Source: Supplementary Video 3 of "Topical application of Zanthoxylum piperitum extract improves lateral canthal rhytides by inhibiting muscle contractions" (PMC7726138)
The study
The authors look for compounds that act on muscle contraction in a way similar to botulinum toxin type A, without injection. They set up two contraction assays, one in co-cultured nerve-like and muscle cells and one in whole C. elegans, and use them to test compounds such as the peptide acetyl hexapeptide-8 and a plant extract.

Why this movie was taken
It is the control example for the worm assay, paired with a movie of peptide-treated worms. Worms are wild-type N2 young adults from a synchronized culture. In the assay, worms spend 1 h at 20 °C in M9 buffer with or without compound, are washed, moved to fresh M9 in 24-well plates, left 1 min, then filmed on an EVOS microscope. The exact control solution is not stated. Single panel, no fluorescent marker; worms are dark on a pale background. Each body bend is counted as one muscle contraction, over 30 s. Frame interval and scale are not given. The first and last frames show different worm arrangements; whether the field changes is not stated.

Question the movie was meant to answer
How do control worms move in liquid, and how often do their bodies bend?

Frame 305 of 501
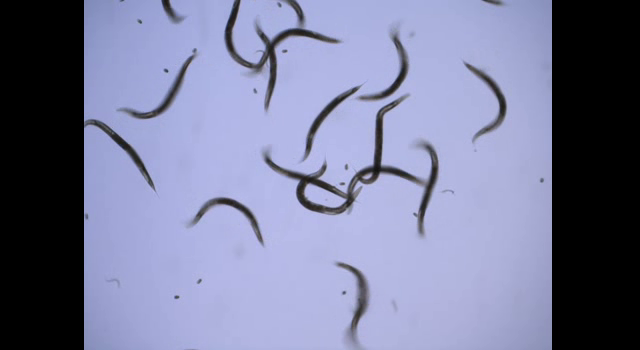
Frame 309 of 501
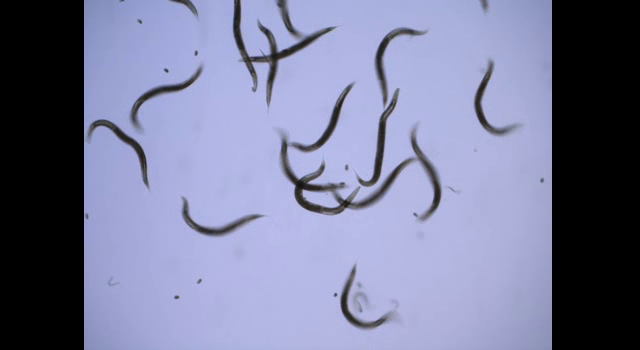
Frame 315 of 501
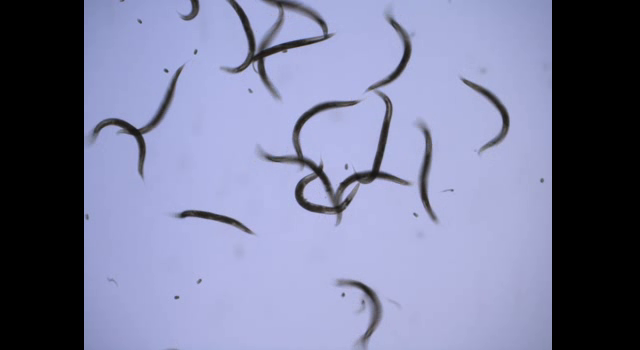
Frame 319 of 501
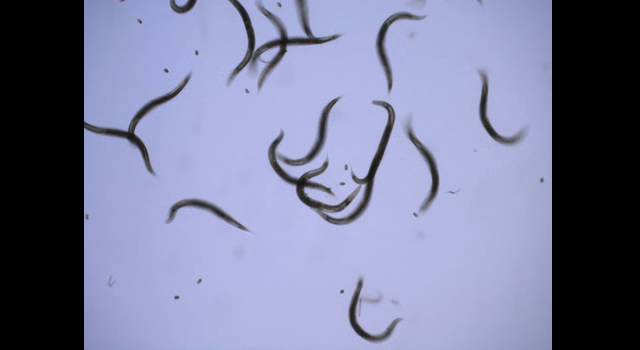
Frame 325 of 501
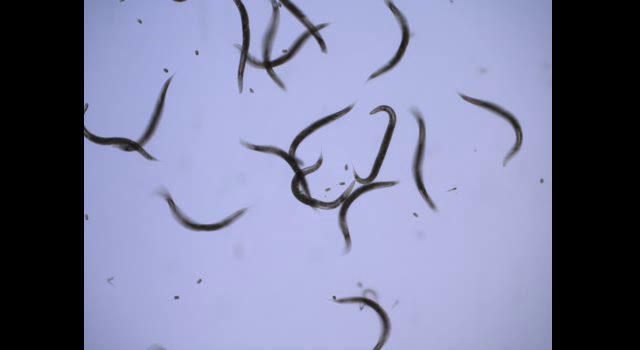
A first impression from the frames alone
The trunk pivots about the nearly fixed tail hook, leaning opposite to the head bend, with little net travel. Seen: with the head bent left (319-339, 458, 486-501) the straight trunk leans right; with it bent right (355-401) it leans left, or stands nearly upright (305, 472-479). The tail hook stays beside the same egg for about 200 frames. Established: at very low Reynolds number a single-hinge, reciprocal stroke gives no net propulsion. Inference: this worm may be a natural one-hinge swimmer whose trunk recoils from each head sweep, which separates muscle activity from thrust. An adhering tail is the main alternative, and the final rightward lean suggests the motion may not be perfectly reciprocal.

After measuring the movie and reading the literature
A resting worm's stiff body recoils from head sweeps
In a control dish one worm moves only its head, and the rigid rest of its body swings the opposite way in all six measured sweeps, turning about a point inside the trunk and not at the tail; whether the tail is wholly free is likely but not proved.

Among vigorous swimmers in this control movie, one worm (frames 283-501) holds a straight trunk and hooked tail while its head sweeps from side to side. The first reader saw the trunk lean opposite to the head and took the tail hook as the pivot. I fitted the centreline in every frame and checked it by overlay.

The lean is real, in six of six sweeps. Head angle and trunk lean correlate at -0.90, and at -0.91 without the most occluded frames. The trunk hardly bends (SD 5 degrees), so a stiff body is being turned.

The tail pivot is not confirmed. The tail base moves opposite to the neck in six of six sweeps, and the still point lies about 77% down the trunk, while the nearby egg stays within 0.2 pixel. In a resistive-force model, a free body turns about 70% down and a body pinned at the tail tip about 90% down. Restarted sweep by sweep, the free model is closer than the pinned one in six of six turns.

Some results speak against full freedom. Over the whole record, lean error does not separate the models (11.0 versus 11.1 degrees). The free model underpredicts five of six turns, and the head length that repairs three of them overshoots another. In the cleanest sweep (479-497) the pivot is at 83%, so weak sticking or floor drag remains possible. Head contact by neighbours was not measured, and one turn (338-354) is plainly enlarged by a swimmer pressing on the neck.

The "one-hinge, reciprocal" idea is not supported. The front of the head bends 8-11 frames before the neck, and the two angles circle a net 3.6 times; about half of this falls in occluded frames, but the S-shaped head is plain at 344-347. The worm ends about 11 pixels headward, whereas the model gives about 2, and part of the gain coincides with contact. Propulsion is not shown.

The state resembles rest. Quiescence in liquid is defined irrespective of head movement (PMC2834598), and resting swimmers are sharply bent (PMC7478975). Injury is not excluded. A second still worm also moves its head (by eye); the peptide movie shows no similar case (0 of 1).

The source paper's text does not mention it; Fig 3 was not opened. What remains new is the measured recoil and head-confined wave in one worm. Recoil follows from established low-Reynolds mechanics, so interest is modest.

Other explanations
Tail firmly stuck: against it, tail base moves opposite to neck in 6 of 6 sweeps and pinned turns are too small in 6 of 6; for it, pivot 0.83 and small tip motion in 479-497. About 7%; weak sticking or floor drag about 18%.
Neighbours push the trunk: true in part. At 342-345 a swimmer presses on the neck and that turn exceeds the free model by 13-19 deg. Flank contact above threshold in 3 of 6 sweeps; head contact not measured. As the main cause about 8%, since 479-497 has no flank contact and still turns 27 deg.
Active trunk bending: trunk bend SD 5 deg. Under 5%.
Stage drift: egg SD 0.2 px. Excluded as the source of the swing.
Head-wave thrust as source of the drift: model +1.9 px with the wave, -2.0 px hinge only, observed 11-15 px with contact included. Not supported in size; about 20%.

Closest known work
Nearest: PMC2834598 (passages read): in M9 worms alternate swimming and quiescence, scored as fewer than two body bends per 5 s "irrespective of movement of the nose/head". Same: still body, moving head, in liquid. Left as new: the measured recoil, its pivot and the head-confined wave, in one worm.
PMC7478975 (passages read): resting swimmers keep a sharply bent, kinked posture. No recoil measured in what I read.
PMC7252393 (passages read): "body immobile but head mobile" category on plates.
PMC5780042 (passages read): head and tail rhythms decoupled; there the tail keeps moving.
PMC4099128 (passages read): hockey-stick posture in larval lethargus.
PMC4241991 (abstract only): single-hinge micro-scallop; this head has two phased bends.

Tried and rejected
First tracker lost the head after frame 466 and a backward seed failed (r4); head refitted. Whole-record simulation did not separate free from pinned by lean error or correlation, only by pivot; sweeps were then restarted singly. Swimmer spectrum: broad peak near 11 frames with harmonic near 5.5, used only to say the head cycle is several times slower. The net-thrust claim was dropped. Earlier wording "free of contact" for three sweeps was narrowed to "little trunk-flank contact".

